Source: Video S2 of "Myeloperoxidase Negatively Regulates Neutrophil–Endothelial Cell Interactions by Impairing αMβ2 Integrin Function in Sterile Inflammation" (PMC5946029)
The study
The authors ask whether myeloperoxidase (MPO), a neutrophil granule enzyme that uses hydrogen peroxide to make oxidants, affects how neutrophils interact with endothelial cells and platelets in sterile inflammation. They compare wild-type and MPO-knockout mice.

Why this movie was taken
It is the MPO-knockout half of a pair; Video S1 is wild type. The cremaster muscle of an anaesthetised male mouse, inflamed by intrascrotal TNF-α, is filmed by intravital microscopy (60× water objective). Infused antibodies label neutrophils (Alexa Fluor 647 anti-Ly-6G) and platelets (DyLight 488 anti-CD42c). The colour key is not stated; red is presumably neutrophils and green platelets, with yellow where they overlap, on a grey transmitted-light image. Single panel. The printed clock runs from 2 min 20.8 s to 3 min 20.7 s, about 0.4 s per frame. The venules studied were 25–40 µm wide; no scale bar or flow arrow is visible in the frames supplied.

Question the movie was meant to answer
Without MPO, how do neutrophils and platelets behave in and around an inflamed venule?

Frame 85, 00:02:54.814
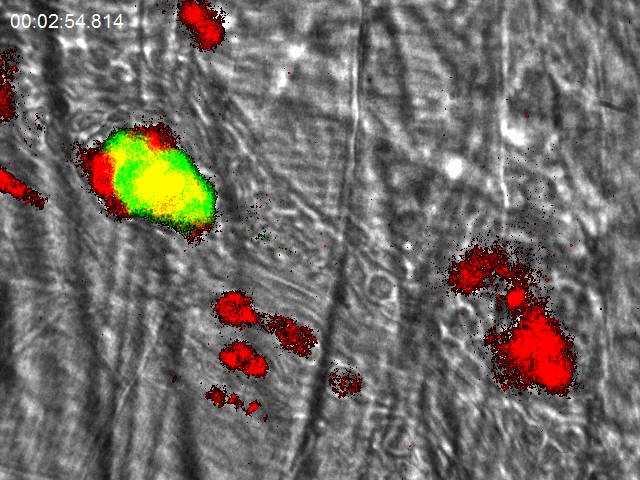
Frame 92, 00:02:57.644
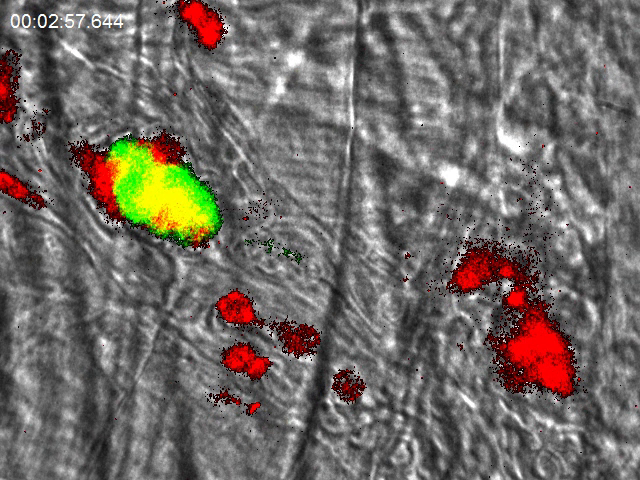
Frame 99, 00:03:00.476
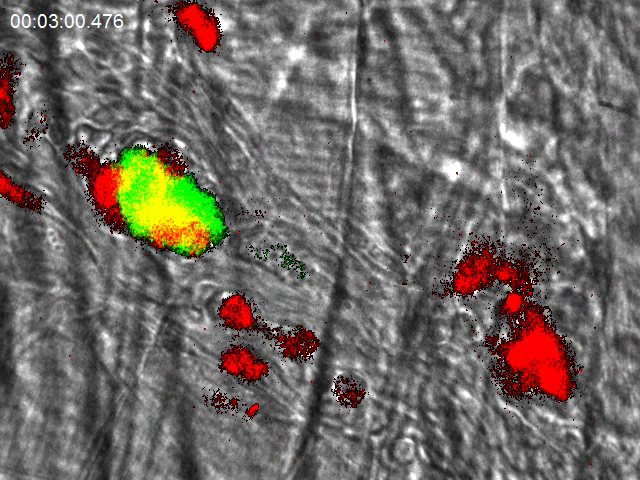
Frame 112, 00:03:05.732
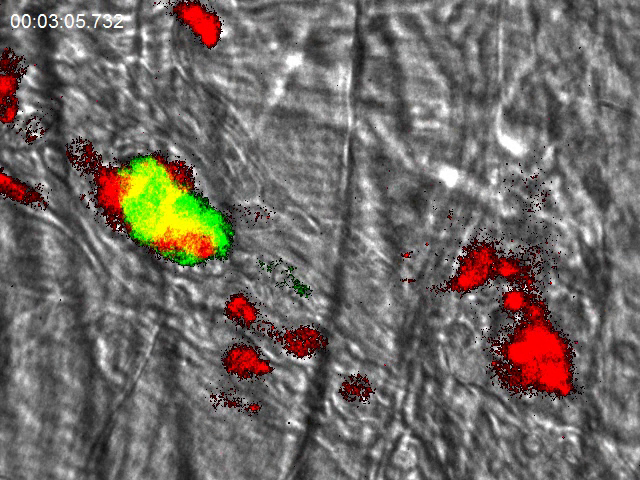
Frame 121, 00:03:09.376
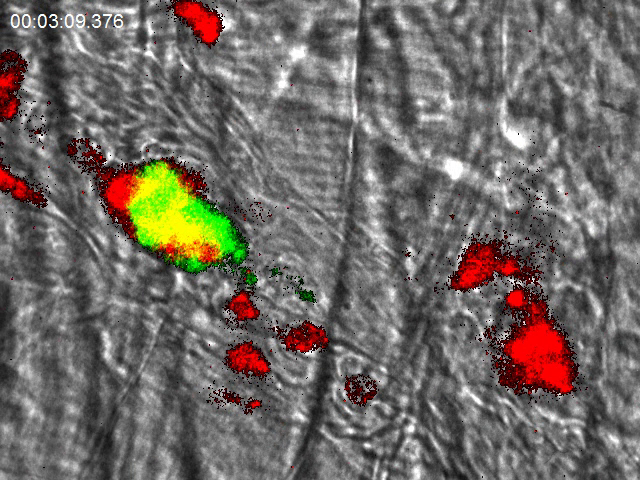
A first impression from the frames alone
Stably held aggregate lets go and slides downstream as one coherent body. Seen: the aggregate barely moves for about 30 s, then its Ly-6G and CD42c signals advance together by about half its length while tissue landmarks stay put. It slows toward the end without breaking up. Inference: neutrophil–platelet and platelet–platelet bonds outlast the bonds to endothelium, so the mass slips on serially failing and re-forming contacts. Adhesion after TNF-α is usually described cell by cell (rolling, arrest, crawling); a whole mixed aggregate creeping near 45 µm per minute is a different mode. Without MPO the wall grip could be the weaker link, but a single field cannot show that.

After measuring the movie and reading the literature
Stuck neutrophil–platelet clump slips downstream, trailing an anchored strand
In one inflamed venule of an MPO-knockout mouse, one clump of neutrophils and platelets that had held almost still for 30 seconds slid downstream by just under half its length and slowed, while dim neutrophil material at its rear stayed fixed to the spot and was left behind as a strand.

One clump in one knockout venule does this; neither of two large clumps in the single wild-type movie does. No shear measurement, z-stack, adhesion blockade or second knockout field exists, so the cause is untested.

In an inflamed cremaster venule, a mixed clump of neutrophils and platelets stays nearly still for half a minute and then slides downstream. Every frame was registered on the muscle pattern, and a distant neutrophil cluster stays put. Against that background the clump does not move in frames 1-40, creeps at 0.28 px/s in frames 41-75, and then goes at 3.1, 2.2 and 1.1 px/s in successive thirds. A hold ending at 30.7 s followed by exponential slowing fits far better than constant speed, although finer windows are uneven and allow a pause near frame 120. Both colours travel 62-66 px, just under half the clump's length, and both edges move. Tissue drift is excluded and focus change or front growth is very unlikely. If the field is the stated 0.02 mm2, the journey is about 16 um.

Two parts of the first reading fail. The clump is not one coherent body: the platelet mass keeps its form, flattered by saturation, but the neutrophils rearrange around it, and did so already during the hold. Some rolling is likely. Nor did it let go cleanly. During frames 41-70 a dim neutrophil projection extends upstream from the rear. From frame 63 its tip is within 5 px of one tissue position in 86 of 87 frames, fewer at the strictest threshold, while the clump leaves it behind. The connecting strand is continuous to about frame 120 and then thins.

The best account is failure of the main wall grip under flow, with other contacts braking the mass and neutrophil material left anchored upstream. Movement follows the authors' flow arrow. Individual failing and re-forming contacts are not seen. Whether the strand carries load is undecided, and it might be a cell that simply spread upstream and stayed. A nearby neutrophil sped up just before the slip, so a change in flow may have been the trigger. Nothing here speaks to MPO.

The paper prints this field at 0, 30 and 60 s in Fig. 1A, where the shift can be seen, but never mentions it. Single rolling neutrophils are known to trail load-bearing tethers (PMC4928115), and large neutrophil-platelet aggregates to form and block vessels (PMC10906226). What remains is a single recorded passage from hold to slip in a multicellular clump.

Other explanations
1. Tissue drift: excluded by registration and landmarks, about 1%.
2. Focus change through a fixed mass: front and rear both travel and the rear uncovers lumen, green area stays within about 6%; about 2%. Focus change may still explain part of the dimming red.
3. Rolling or tumbling contributes: supported by the 28 deg neutrophil rotation but the green outline turns only about 12 deg; contribution about 35%, a full roll unlikely.
4. Neutrophils actively crawling and carrying the platelets: upstream protrusion before the slip shows active cells, but travel is downstream with sudden onset; about 15%.
5. A rise in flow rather than weakening grip as trigger: the neighbour's earlier speed-up is for it; upstream grey-change falling from about 30 to 26 is against it, but is a weak proxy. Undecided.
6. Growth at front with loss at rear: area falls, both edges move; about 3%.
7. The strand is a separate neutrophil crawling upstream or arriving, not a stretched anchor: it emerges continuously from the rear lobe, yet a cell spreading upstream and then staying put would look the same; about 35%. NET-like material not excluded.

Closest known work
Nearest: PMC4928115 (opened): single mouse neutrophils rolling on P-selectin trail 2-30 um load-bearing tethers and jump when one breaks. Same: rear attachment left in place as the body moves downstream. Different: single cells in vitro at high shear with thin membrane tethers; here a multicellular clump in vivo with a visibly thicker strand and no demonstrated jump.
PMC10906226 (opened): large neutrophil-platelet aggregates form in situ and occlude lung microvessels; the passages read describe growth and occlusion, not wall slip. It cites Bennewitz 2017 on microemboli (not opened).
PMC10144907 (opened): aggregate adhesion and firm versus rolling neutrophils; nothing on translation of a whole aggregate in the passages read.
PMC10431918, PMC13694715 (abstract openings only): uropod detachment of emigrating neutrophils.
Left as new: one recorded hold-to-slip transition of a mixed clump with neutrophil material left in place. Ten searches found no match, but they cover titles and abstracts only and older thrombus work may be missed.

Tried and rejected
Drift, focus, growth and repeated frames. Stick-slip steps sought, not resolved. Collision by a labelled cell at onset: none in 16 frames from 68 to 84; unlabelled cells cannot be excluded. Flow change as trigger: mixed evidence. My earlier statement that the clump does not jump when the strand thins is withdrawn as too noisy. First wild-type box measurement was contaminated by neighbours and replaced. Lumen width too ragged to fix the scale. Positive control: the method follows a separate neutrophil moving at about 2 px/s and finds another nearly fixed.

